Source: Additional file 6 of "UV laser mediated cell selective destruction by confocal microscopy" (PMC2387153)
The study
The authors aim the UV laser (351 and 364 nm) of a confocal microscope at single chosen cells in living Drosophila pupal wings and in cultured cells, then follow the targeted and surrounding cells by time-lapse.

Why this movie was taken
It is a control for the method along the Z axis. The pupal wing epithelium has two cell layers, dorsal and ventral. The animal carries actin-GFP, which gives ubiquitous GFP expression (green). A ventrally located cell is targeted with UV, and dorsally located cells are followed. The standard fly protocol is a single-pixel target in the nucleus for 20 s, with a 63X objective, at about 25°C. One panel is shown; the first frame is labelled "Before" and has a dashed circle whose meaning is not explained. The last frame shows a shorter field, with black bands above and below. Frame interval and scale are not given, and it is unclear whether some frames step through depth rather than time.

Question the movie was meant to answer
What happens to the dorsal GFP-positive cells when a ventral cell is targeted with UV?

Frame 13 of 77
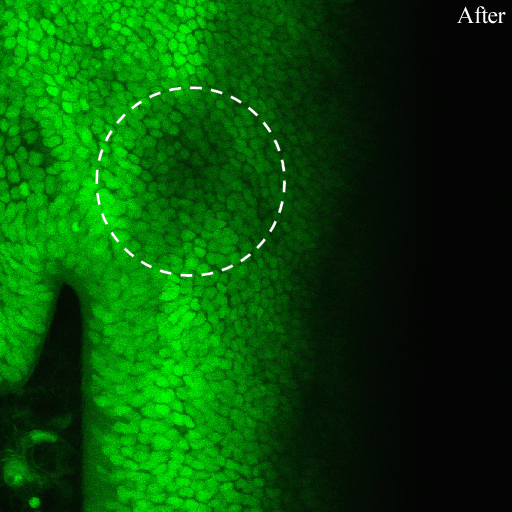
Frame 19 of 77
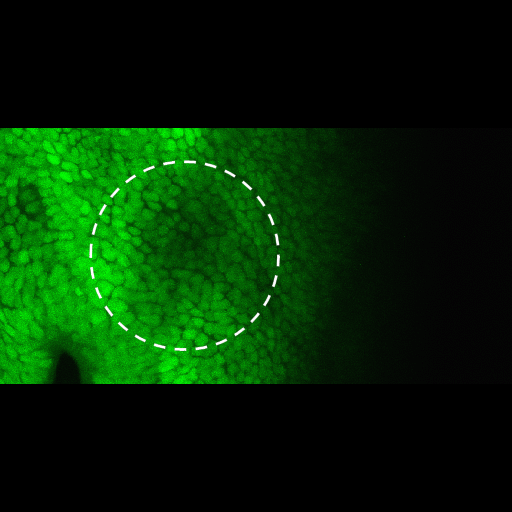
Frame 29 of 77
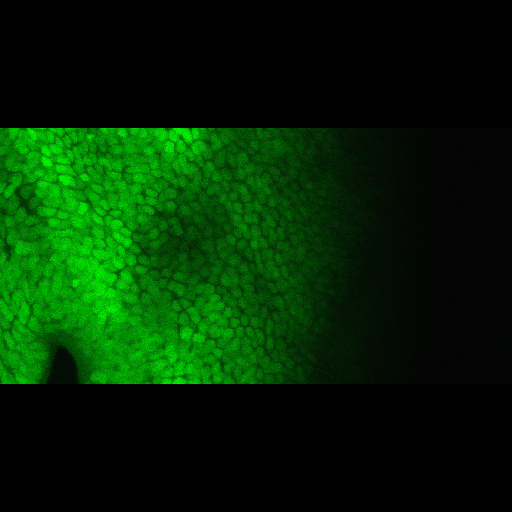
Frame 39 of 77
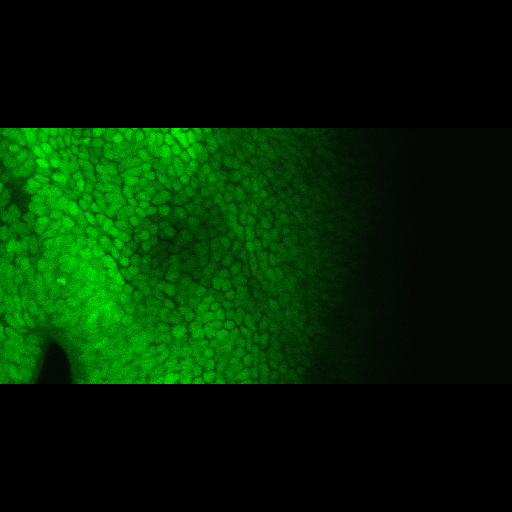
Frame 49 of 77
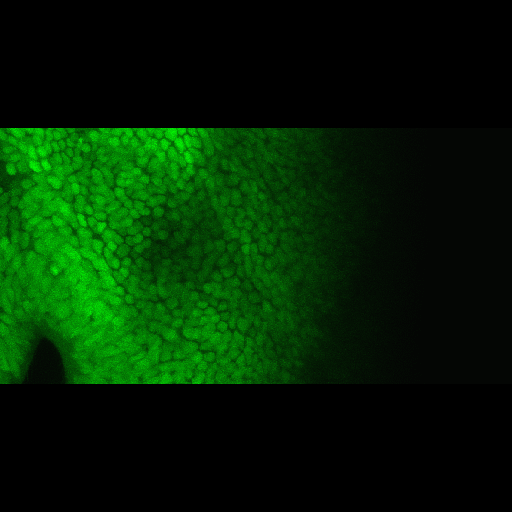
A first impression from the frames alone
One ventral target leaves a lasting, many-cell-wide GFP deficit in dorsal cells that stay in place. Seen: between Before and After, the circle centre loses about 40% of its GFP signal (earlier note), grading out over four to five cell widths. The patch is still dim at frame 77, and its resolvable cells remain packed. Known: one-photon UV is absorbed along the whole light cone, and GFP does not pass between cells through junctions. Inference: the control separates killing from exposure. Killing looks confined in depth, but the UV dose is not. The lack of recovery could mean slow GFP synthesis, bleaching by imaging, UV-impaired transcription or translation, or a lasting dip of the sheet.

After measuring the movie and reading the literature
UV aimed below dims many cells above
In one fly wing, aiming a UV laser at one cell in the lower layer dimmed a patch several cells wide in the upper layer by up to 40%, and the patch was still clearly dim at the end of the movie, which fits bleaching by the out-of-focus beam and was already reported by the authors.

First, what could not be tested. There is one ventral target, one dim patch and one animal, with no death marker, no DNA-damage stain, no depth stacks over time and no matched 488 nm bleach in this tissue. Cause is therefore inferred.

What is seen is solid. Between Before and After, signal at the circle centre falls to 0.60-0.62 of its starting value. The loss fades out over about 60-70 pixels, some four to five cell widths, and tissue beyond is unchanged at 1.01. The patch travels with the moving tissue and stays dim: relative to a surrounding ring, its centre is 0.60 at frame 19 and 0.61 at frame 77 by one tracker, 0.59 and 0.60 by another, and re-centring on the darkest spot gives 0.45 and 0.44. Planted recoveries were detected, but unrelated sites vary by about 17%. So full recovery is excluded, half is unlikely, and a quarter is not excluded. The outskirts rise slightly, within that error. The time base is uncertain: 30 images at 3 minutes is 1.5 h, while the card says 5h40'.

The best reading is bleaching by the out-of-focus part of a one-photon beam. The loss is present in the first After image, graded, lies above the target and lowers mean and contrast together. Fig. 3D shows a pale column through both layers under a level surface. In the one comparable movie, S5, survivors around two same-layer kills are also dim, and stay so over its 34 minutes. Imaging alone costs the surround only about 4%.

Against a pure bleaching account, the centre's fine pattern changes between Before and After more than dimming and noise predict. Some change of plane or cell shape is likely, and it is not proven that the same central cells are seen before and after. A one-pixel inward shift is matched by 3.7% of sham sites. Non-recovery could mean slow GFP turnover or impaired synthesis; the one 488 nm-bleached glial cell that regains GFP differs in type and driver, so it cannot decide.

The source paper already reports the dimming, as 'weak bleaching' in the text and 'reduced fluorescence signal' in the Fig. 3 legend. Only its size, spread and persistence are added. The nearest other paper opened uses multiphoton ablation in fly epidermis and reports confinement to the target. The lesson, that 'not killed' is not 'not exposed', is a known limit of one-photon targeting.

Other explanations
1) UV-impaired GFP synthesis adding to slow recovery: about 12%. For: no full recovery, whereas the 488 nm-bleached glial cell regains GFP. Against: S3 is one cell of another type, repo-Gal4 driven, with a deeper bleach; stable GFP suffices; the outskirts may be partly recovering. Test needed, not runnable: matched 488 nm bleach, nascent-synthesis stain.
2) Dip or change of plane as main cause: about 10%. For: texture change; inward shift of about 1 px, which 3.7% of 107 sham sites match. Against: contrast not blurred, level surface in Fig. 3D. Test needed, not runnable: stacks over time.
3) Bleaching by imaging: under 3%. It would be field-wide; far tissue is 1.01 at frame 13 and about 0.96 at 77.
4) Lost ventral signal seen through a projection, as contributor: about 10%. Methods mention Z projections; Fig. 3D shows dimming in the dorsal layer itself.
5) Death of some dorsal cells: about 5%. No hole or area loss, but very low signal lies in the dorsal layer in Fig. 3D and there is no death marker.

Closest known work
Nearest: PMC2387153 (opened), the source itself: same movie, same dimming, same reading as bleaching. Left as new: only the numbers (depth, radius, lack of full recovery). PMC9845895 (opened by passages): single-cell ablation in Drosophila epidermis with near-infrared pulses; says damage is confined to the target, low power only bleaches, and excess power harms the surroundings; multiphoton, not one-photon UV. PMC5501159 (opened by passages): two-photon killing in mouse brain without collateral damage. PMC10819415 (opened by passages): strong out-of-plane bleaching under deep-blue or UV excitation, avoided with three-photon; bacteria. PMC8775990 (opened by passages): low out-of-focus damage with two-photon; red proteins. PMC4357734 (search abstract only): UV delays RNA synthesis recovery in human cells; different system.

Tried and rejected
Global gain or drift. Blur or defocus as main cause. Recovery hidden by drift: two trackers and a re-centred measure stay flat, but sensitivity is limited by a 17% sham spread, so my earlier statement that a quarter recovery would have been visible is withdrawn. Outskirt rise as true recovery: ratio 1.06 and 1.04, reached by 20% and 24% of 85 sham sites, so not established. Inward pull: -1.05 px at the target; sham mean -0.28, SD 0.41; 3.7% of 107 sham sites match it; a lead only. S3 as a quantitative turnover control: rejected, colour map only roughly inverted, and driver and cell type differ. S5 target zone rising from 0.37 to 0.62: read as gap filling, which the paper describes.

